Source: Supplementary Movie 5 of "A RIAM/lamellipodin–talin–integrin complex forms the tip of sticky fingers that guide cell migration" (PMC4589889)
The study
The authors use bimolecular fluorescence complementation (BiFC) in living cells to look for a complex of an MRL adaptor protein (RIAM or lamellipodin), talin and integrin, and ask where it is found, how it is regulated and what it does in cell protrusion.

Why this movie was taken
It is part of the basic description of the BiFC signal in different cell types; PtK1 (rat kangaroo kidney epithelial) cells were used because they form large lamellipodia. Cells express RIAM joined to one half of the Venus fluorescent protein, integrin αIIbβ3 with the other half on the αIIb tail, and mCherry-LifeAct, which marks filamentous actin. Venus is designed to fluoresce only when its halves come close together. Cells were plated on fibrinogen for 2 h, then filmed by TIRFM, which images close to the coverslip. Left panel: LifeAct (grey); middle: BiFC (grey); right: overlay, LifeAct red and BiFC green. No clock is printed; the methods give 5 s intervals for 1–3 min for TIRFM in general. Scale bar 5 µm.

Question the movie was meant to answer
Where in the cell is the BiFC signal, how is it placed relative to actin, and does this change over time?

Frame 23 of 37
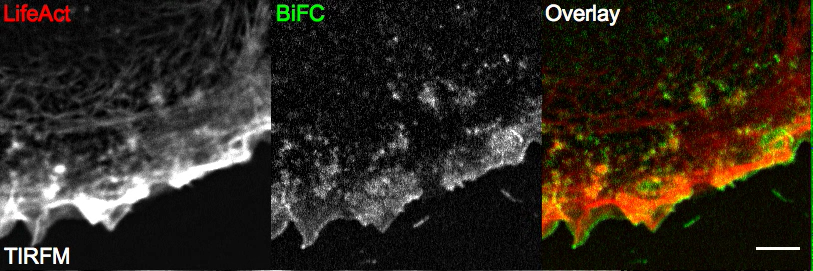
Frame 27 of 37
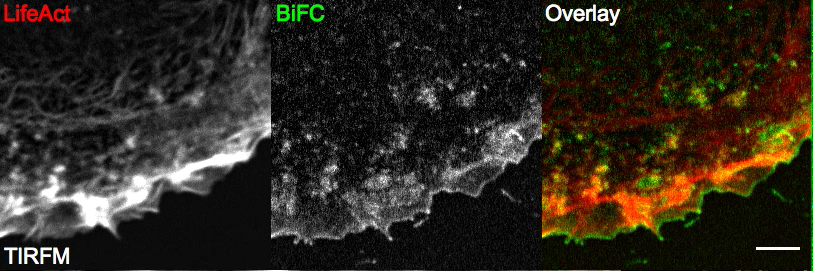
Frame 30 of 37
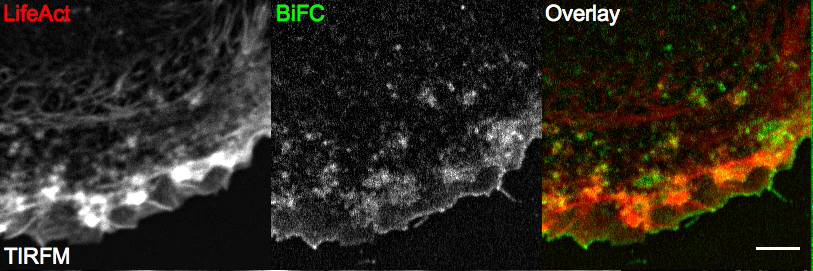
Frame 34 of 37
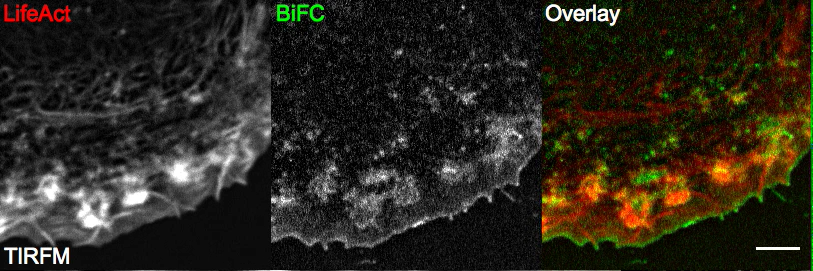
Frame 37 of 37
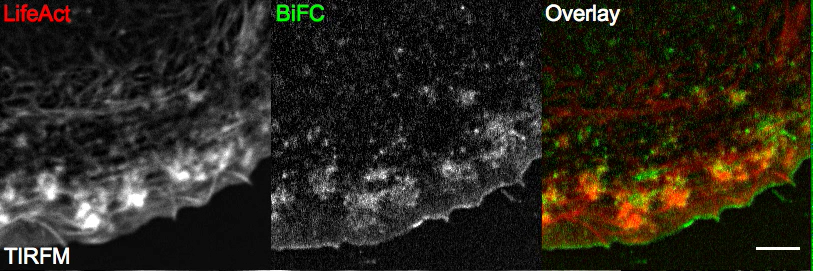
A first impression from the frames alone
RIAM–αIIb complexes fill an actin-poor opening inside an actin ring, a podosome turned inside out. Seen: an oval LifeAct ring opens around frames 21-25. BiFC then becomes enriched inside it and stays there to the end, while the actin around it breaks into foci. Known: a classical podosome has an actin core with integrin and adaptors around it. Here the geometry is reversed. Inference: this could be an integrin-rich membrane domain that excludes or has lost its actin, a flat clathrin-type plaque, a ventral membrane bulge pressed onto the glass, or the end stage of an adhesive actin structure whose complexes outlive the actin. Near-irreversible Venus complementation could favour the last option.

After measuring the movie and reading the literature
Integrin-complex patch stays as its actin fades
In one patch of one epithelial cell, a 3-micrometre area of RIAM–integrin complex signal slid inward from the margin and kept its brightness while the actin over it fell about four-fold, so an actin-poor spot came to look 'filled' with the complex; it was not a stable complex-filled actin ring.

This rests on one patch in one PtK1 cell. The tests that would give the cause, reversible separate tags for RIAM and β3, a membrane marker, talin and clathrin, were not made in this cell and cannot be run on the movie.

Actin near the margin gathers into bright clusters carrying RIAM–αIIb BiFC signal. The first reader saw an actin-poor oval fill with BiFC and proposed an inside-out podosome. The opening and the late patch are real, but the order of events differs. An enclosed actin-poor basin already exists at frame 13. While its rim is brightest (frames 13–20), BiFC inside is 0.74–0.93 of the rim. It passes 1 at frames 21–25, within the range of shifted masks, is 1.3–1.5 at frames 26–29, and exceeds 2 only at frames 34–36, after the bright ring has gone. Most other actin openings are BiFC-poor (median 0.67). A ring with a complex-rich core is therefore a brief overlap, not a stable structure.

Following the patch gives a simpler picture. From frame 10 to 37 its LifeAct falls from 204 to 51, while BiFC stays near 95–109; BiFC around it falls, which adds to the contrast. Whole-zone LifeAct falls only 23% and the channels align to about 1 px. As a control I displaced the same moving path across the margin: 0 of 34 windows showed both so large an actin loss and so well kept a BiFC signal. The same control limits the claim. Of 11 windows that began bright and lost over half their actin, BiFC persisted in 1. Losing actin usually goes with losing BiFC here, so the patch is an exception, chosen after the event. Blob tracking was mixed (21 of 26 forward, 14 of 23 backward).

The patch slides 2.6 µm inward at about the speed of nearby actin. What keeps it bright is untested. A lasting integrin scaffold is one reading; Venus halves that do not separate is another; a membrane fold or bulge against the glass is a third. A clathrin plaque fits the sliding less well.

The paper's passages on this movie mention only edges and actin tips. Its one PtK1 figure, Supplementary Fig. 6a, shows BiFC patches without actin, and Fig. 7 shows ventral BiFC puncta apart from actin in U2-OS cells. The nearest work I opened shows β2 integrin outlasting podosome actin in dendritic cells. What is left as new is one sliding RIAM–αIIb patch: a new case of a known kind, of low interest until repeated.

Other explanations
1. Inverted podosome (organised ring with a RIAM–integrin core), about 0.05. For: a ring is seen, with overlap at frames 21–29. Against: inside BiFC is below rim at frames 13–20, is highest after the ring goes, and most openings are BiFC-poor.
2. Membrane geometry (ventral bulge, fold or ruffle in the evanescent field), about 0.25. For: inward motion with flow, sharp outline, BiFC change confined to one patch, no membrane marker in PtK1. Against: height change alone would not readily lower LifeAct four-fold while BiFC stays level. Not excluded.
3. Clathrin plaque/reticular adhesion, about 0.05. For: integrin sites not needing stress fibres exist. Against: described for αVβ5 without focal-adhesion proteins, while this signal is mostly talin-binding dependent (about 20% left in β3 mutants); the patch slides. No marker.
4. A different BiFC patch flowing in and replacing the early one (tracking error), about 0.05. For: early outline is broad. Against: continuous band in the kymograph.
5. Bleaching, misregistration or scaling, below 0.02: whole-zone LifeAct fell only 23%, offset about 1 px. Display scaling is unknown.

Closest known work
Nearest, opened in passages: PMC4179490. Dual-colour TIRF in dendritic cells: β2 integrin-GFP and kindlin-3 are present before LifeAct podosome cores and outlast them. Same: integrin signal outlives local actin. Left as new: BiFC of RIAM–αIIb, a PtK1 cell, and a patch that slides rather than a fixed framework; one example.
PMC10920918 (opened in passages): αVβ5 scaffold survives loss of focal-adhesion proteins; no RIAM.
Abstracts only: PMC10225744 and PMC5511353, reticular adhesions and flat clathrin lattices; PMC8007706, β3 adhesions sliding with actin flow; PMC12871151, enforced RIAM–talin engagement shortens adhesion lifetime.

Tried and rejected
BiFC filling as a rule for LifeAct openings: median ratio 0.67 in 292 minima. Inverted podosome: fails at frames 13–20. 'BiFC outlives actin' as a rule: 1 of 11 moving windows; blob tracking 21 of 26 forward, 14 of 23 backward with merging tracks. Static windows: 8 of 10 that lost over half their actin kept BiFC, but none began bright in actin, and structures move through fixed windows, so not counted as support. Lagged cross-correlation: weak skew. Debris drift centroid: failed, uninformative. Other movies judged by eye only.

